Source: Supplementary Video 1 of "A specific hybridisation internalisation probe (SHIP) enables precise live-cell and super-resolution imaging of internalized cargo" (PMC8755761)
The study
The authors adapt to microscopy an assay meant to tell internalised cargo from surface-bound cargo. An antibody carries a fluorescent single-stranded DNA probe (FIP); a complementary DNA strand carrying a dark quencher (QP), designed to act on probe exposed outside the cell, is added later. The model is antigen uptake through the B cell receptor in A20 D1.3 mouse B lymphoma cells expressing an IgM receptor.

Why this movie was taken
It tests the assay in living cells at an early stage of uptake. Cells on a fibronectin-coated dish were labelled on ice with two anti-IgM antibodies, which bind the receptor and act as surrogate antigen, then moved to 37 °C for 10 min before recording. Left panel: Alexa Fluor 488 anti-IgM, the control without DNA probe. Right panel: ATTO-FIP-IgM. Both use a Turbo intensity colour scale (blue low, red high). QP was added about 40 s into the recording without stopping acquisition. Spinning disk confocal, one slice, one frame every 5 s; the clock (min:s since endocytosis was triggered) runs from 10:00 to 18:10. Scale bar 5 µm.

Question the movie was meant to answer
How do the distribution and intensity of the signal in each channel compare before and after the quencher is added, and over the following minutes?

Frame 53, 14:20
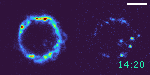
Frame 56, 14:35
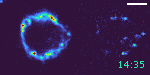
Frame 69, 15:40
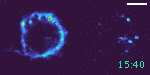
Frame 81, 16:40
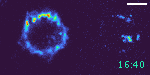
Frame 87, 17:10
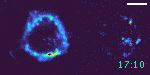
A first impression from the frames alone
Dense receptor foci just inside the rim carry almost no quench-protected FIP. Seen: Alexa 488 anti-IgM forms spots that look detached from the rim (frames 65-82 and again 96-99) and are among the brightest sites late in the movie, yet FIP there is absent or only a trace. An Alexa spot inside the flank membrane (frames 76-79) also lies beside the FIP rather than on it. Known: hybridised quencher should keep FIP dark even after uptake. Inference: these are either open folds or pits, or vesicles that closed after QP arrived. The second case would mean uptake of already quenched receptor, which FIP cannot report and a simple reading of the assay would miss. Either way, the densest clusters are not where protected receptor sits.

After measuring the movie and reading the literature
Quenched receptor spots just inside a cell's edge
In one B cell, two hand-followed clusters of labelled receptor just inside the edge showed almost no signal from the probe that marks protected receptor; they could be folds still open to the outside or pockets that closed after the quencher was added, and this movie cannot tell which.

The deciding test, whether these spots are open to the outside or closed, cannot be run on this movie, and one check of my preferred mechanism came out mixed. What follows concerns two foci in one cell.

After quencher, Alexa 488-marked receptor still outlines the cell, while FIP survives mainly in vesicles on one side. The upper-left focus hangs from the rim by a stalk in frames 55-67, looks free in 69-70, rejoins the bright arc by 74-76 and separates again in 96-99. In frames 69 and 99 its brightest in-plane bridge is only 0.23 and 0.13 of its peak. FIP on it is 0.06-1.1 display units, like its surroundings, against 130-340 expected if unquenched. Alexa-matched rim nearby reads 1.4-3.4, though clipped blacks make such small differences approximate. The channels align to 0.2 pixel and FIP spots of 40-73 units are seen in the same period.

The flank spot sinks about 1 µm in frames 72-83 while the edge stays put, and fades without FIP, beside FIP vesicles rather than on them.

The first reader's wider claim fails. Across 879 Alexa maxima, brighter Alexa goes with more FIP (rho 0.55), and bright sites at top, bottom and upper right hold 12-15 units against 3.5 at upper left. The poverty in FIP is local.

I favour an open fold for the upper-left focus, at about 55%. The stalk and the return to the arc support it. I had inferred that the outer membrane lifts off a stationary focus, but in that sector the bright ridge partly follows the edge (rho 0.42) and does not brighten as the edge moves out. A strict detector found only the flank spot, over four frames, and missed the upper-left focus; in Movie 2 its three tracks were all FIP-positive. A looser count there, 12 of 91 inner maxima without FIP, does not outweigh that. Uptake of already quenched receptor therefore rests on one candidate that an open fold or focus loss explains at least as well.

Invaginations joined to the surface are published at bleb bases and for the T cell receptor; the match is inference. The source paper already circles FIP-negative spots and calls them non-internalised. Its figure of this cell stops before these events, and its text does not discuss uptake after quencher. What remains new is small: the live behaviour of two such foci. A membrane dye with z-stacks, and an Alexa 488 quenching antibody at the end, would settle it.

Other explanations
1. Vesicle closed after quencher, holding already quenched receptor. About 20% upper left, 35% flank. FOR: flank spot moves about 1 µm inward without FIP and is the one strict FIP-negative track. AGAINST: upper-left focus rejoins the arc; flank spot fades and the strict track lasts only 4 frames; Movie 2 strict tracks 0 of 3 FIP-negative.
2. Tilted or overlapping rim in one slice. About 20% upper left; for the flank spot, an open fold or tilted rim leaving focus, about 60% together. FOR: one optical slice, strongly moving edge, ridge moving partly with edge. AGAINST: compact spot with a stalk and weak in-plane bridges.
3. Misregistration or insensitive FIP channel. Under 3%. AGAINST: offset 0-0.2 px, FIP spots of 40-73 units in the same frames.
4. FIP lost by acid, degradation or bleaching in closed vesicles. Under 5%. FOR: paper reports slow FIP loss. AGAINST: neighbouring FIP vesicles stay visible.

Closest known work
PMC8755761 (source, opened): same class of FIP-negative, Alexa-positive spots in fixed cells, labelled non-internalised. Left as new: their live behaviour in one cell.
PMC13213987 (PNAS 2026, opened in part), nearest mechanism: sub-bleb invaginations, joined to the plasma membrane by electron microscopy, including in Ba/F3 cells; occasionally fragment and internalise. Differs: no ligand-bound B cell receptor, no quencher; that our foci are such structures is unproven.
PMC6912536 (Cells 2019, opened by keyword): T cell receptor in GRAF1 tubules still connected to the surface; T cells with mutant Cdc42.
PMC8589448 (search result only): B cell uptake of tethered antigen after membrane permeabilisation; a different process.

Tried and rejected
Rejected: the general claim that the densest clusters are not where protected receptor sits (rho 0.55; residual surface FIP and vesicles just under the rim may add to it). Rejected: misregistration. Weakened: the lifting-membrane model (ridge moves partly with edge, brightness unrelated) and repetition in Movie 2 (0 of 3 strict tracks; overall Alexa-FIP rho 0.03). No depth trend in FIP/Alexa. No separated foci in frames 1-9 and no lasting track in 13-50, so there is no pre-quencher reference focus. The strict detector's miss of the upper-left focus means its negative results are of limited weight. Earlier masks failed: angle and depth tables of checks are discarded. Three searches on SHIP and quencher limits gave no other paper on post-quencher uptake (openly licensed titles and abstracts only).

